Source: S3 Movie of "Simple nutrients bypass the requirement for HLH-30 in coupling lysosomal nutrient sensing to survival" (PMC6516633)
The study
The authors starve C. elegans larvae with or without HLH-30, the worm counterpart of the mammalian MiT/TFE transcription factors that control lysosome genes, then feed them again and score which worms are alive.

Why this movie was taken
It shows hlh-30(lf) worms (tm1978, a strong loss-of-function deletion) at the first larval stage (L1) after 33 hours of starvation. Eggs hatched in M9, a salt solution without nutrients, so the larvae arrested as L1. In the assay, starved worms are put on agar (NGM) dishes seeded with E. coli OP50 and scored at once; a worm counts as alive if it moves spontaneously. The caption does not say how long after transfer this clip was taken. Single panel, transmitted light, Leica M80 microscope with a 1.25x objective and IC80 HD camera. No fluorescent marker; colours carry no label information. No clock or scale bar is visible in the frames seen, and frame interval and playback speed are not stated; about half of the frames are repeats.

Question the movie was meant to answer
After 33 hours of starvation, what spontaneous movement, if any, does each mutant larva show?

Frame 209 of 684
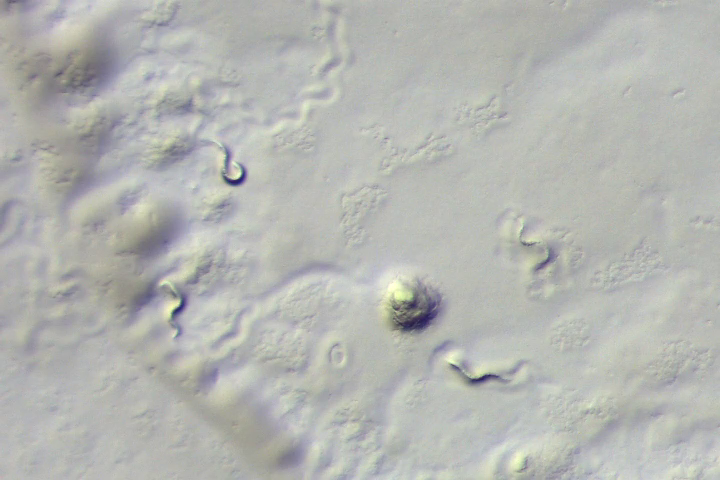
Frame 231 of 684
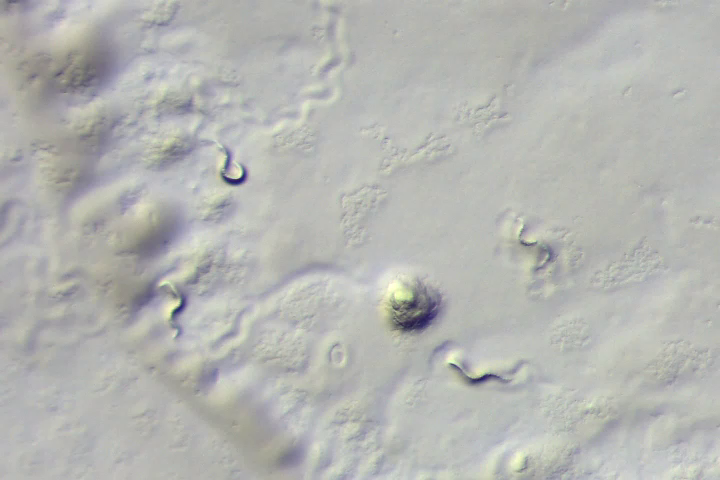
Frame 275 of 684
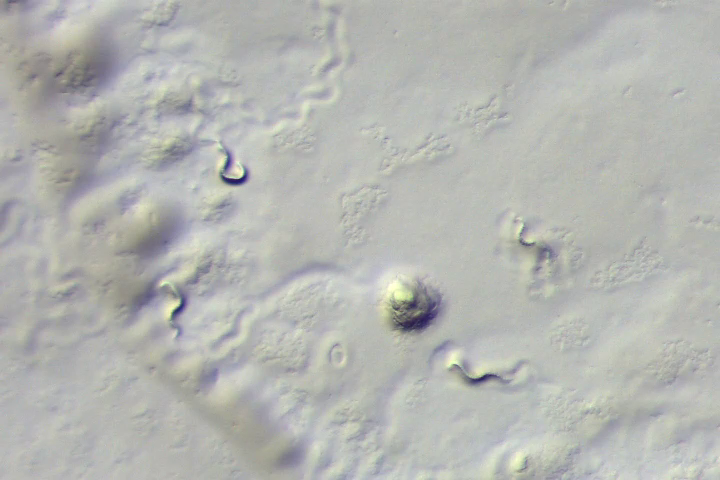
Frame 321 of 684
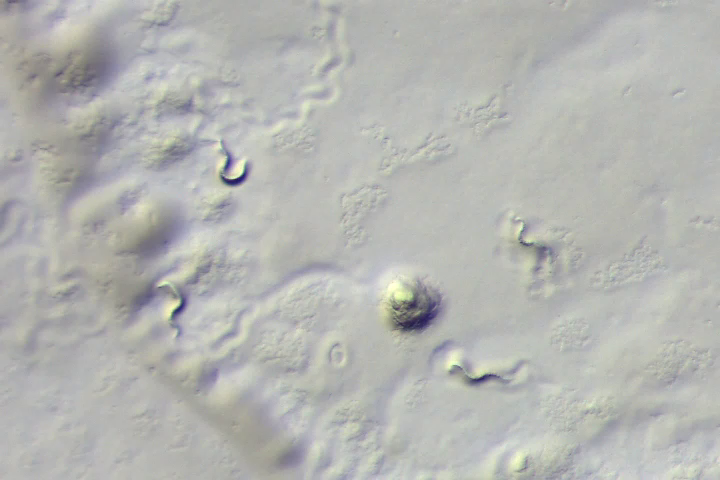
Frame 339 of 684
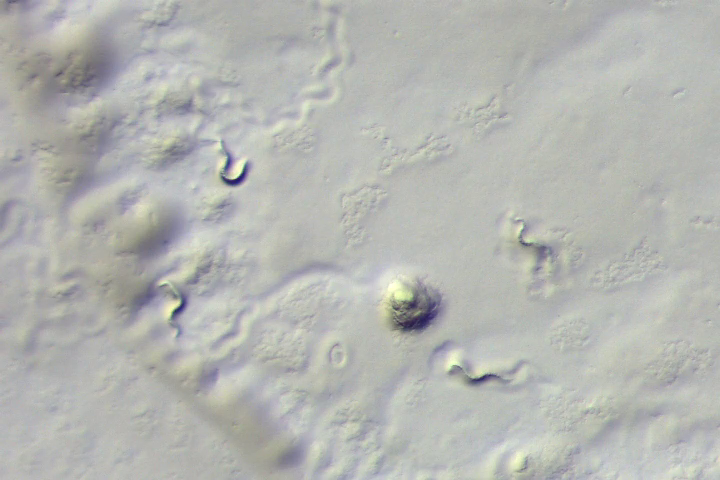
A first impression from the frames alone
Propulsion and head bending separate: the larva slides through fixed bends, nearly stops near frames 209-231, then only its leading end keeps bending until it creeps again late. Seen: until about frame 209 the trailing end draws in and the body follows its own curve. The base of the curl then flattens (254-293), the end opens (312-339), and the mid-body hardly moves. A counter-bend grows from about 577, together with a small renewed creep. Established: head and neck muscle is controlled partly apart from the ventral-cord wave. Inference: the coupling that passes a head bend backward may fail intermittently in the starved mutant while head drive persists. Weak mid-body muscle held by the surface film could give the same picture.

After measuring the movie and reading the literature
Starved worm stops sliding but keeps bending
One starved mutant larva glides slowly along its own curves, stops about a third of the way through the clip, and then mostly bends its head around a nearly still middle, something at least one equally starved normal larva also does briefly.

The mechanism proposed, a mutant failure to couple head bends to the body, was not tested directly: that needs calcium imaging, liquid assays, rescued L1s and many timed worms. The test that could be run, against wild type, came out against it.

In this one larva, granules inside the mid-body move toward the hook at 0.046 px per frame while its bends stay fixed on the plate. This is ordinary no-slip crawling. The glide ends between frames 211 and 234. The granules then hold within 0.8 px to frame 607 and creep about 1.3 px by 655. Background drift is far smaller than the slide.

After the stop the head turns by about 70 degrees in all and grows a late counter-bend, with mid-body direction nearly constant. In 40-frame windows, head change was at least twice mid-body change in none of 5 windows before the stop and 7 of 11 after it. So the separation is real, but 'only the leading end' is too strong: the base of the hook flattens before the head opens, and the rear end slowly turns by about 39 degrees and reverses its bend. Image change at the tail is no larger than in the mid-body, so the head dominates.

The same measure in wild-type L1s starved for the same time finds one clear case in three worms. The low worm, frames 431-491, has a mid-body shift of 0.1 px while its head region changes about ten times more than its middle. A second worm is a weak case and the third was sliding slightly. My earlier comparison used unequal windows and overstated this; one supposed wild-type pause was in fact a slide. The one clean wild-type pause is also much shorter, about 60 frames against about 350.

I therefore infer, at about 70%, an ordinary pause, prolonged in a sluggish animal. The paper's low ATP value makes sluggishness plausible but is not linked to this worm. Weak mid-body muscle or a holding surface cannot be excluded.

Two of four worms changed behaviour together: the right worm began sliding backward at frame 214. A disturbance of the plate is possible, but the image shows no jolt and it is one event.

Head motion with an immobile body is already a scored state in sleeping adults (PMC7252393). The figures opened in the source paper report survival, localisation or feeding, not locomotion. What remains is a long pause in one mutant larva, of little interest alone.

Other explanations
(2) Mutant-specific failure to pass head bends backward, about 8%. For: after 231 no head bend travels through the mid-body; lasts far longer than the wild-type pause. Against: wild type shows the same separation (1 of 3 worms clearly); the rear end also turns; the base changes before the tip opens. Untested: calcium, rescue, liquid.
(3) Weak mid-body muscle or surface hold, about 12%. For: low ATP, debris-laden surface. Against: the same mid-body slid smoothly for 200 frames on that surface. Untested.
(4) Reversal command with the body held, about 7%. For: a tail bend appears to move headward after 270, where tracing is weakest. Against: no backward granule shift.
Other causes, about 3%. Video artefact is rejected: the background is stable.
Separate question, what triggered the stop (about 35% that it was external or self-contact, compatible with any of the above): the right worm, still before, began sliding backward at frame 214 by fit, and activity of hook and right worms rises at 205-211, so 2 of 4 worms change together; the lower worm rises modestly, the left does not. The hook's tip is close to its own body at 195-215. Against: no image jolt (at most 0.04 px), one event only, chance synchrony in wild type not tested.

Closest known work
Nearest: PMC7252393 (opened). It scores 'head mobile but body immobile' as a category during stress-induced sleep; most aptf-1 worms moved only the head. Same: head motion without translation as a recognised state. Differs: adults in sleep, other gene, and no arrested L1s.
PMC5780042 (opened passages): head and tail undulate at separate frequencies when neck or mid-body drive is blocked, or in uneven viscosity. Same: ends can bend independently. Differs: rhythmic, manipulated; here less than one cycle.
PMC3604732 (opened passages): head moves more complexly than the body; measured during forward crawling.
PMC13445239 (abstract opening only): L1 arrest of 0-6 days did not change locomotion scored after plating.
Left as new: only that a starved hlh-30(lf) L1 can hold such a state for most of a clip (1 worm). One directed search found no paper on hlh-30 L1 crawling, which is not proof of absence.

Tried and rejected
Drift or a global shift as the cause of the stop: rejected. Fixed-line kymographs at the hook were ambiguous because the body tilts; granules were followed along the traced edge instead. The first wild-type comparison used unequal windows (40 vs 90 frames), so 'wild type separates more cleanly' was unfair and is withdrawn; a check repeats it with 40-frame windows. That test lowered the count of clean wild-type worms to 1 of 3. A backward slide of the hook worm was looked for and not found. Automatic wild-type speed is rough and can lock onto tracks.

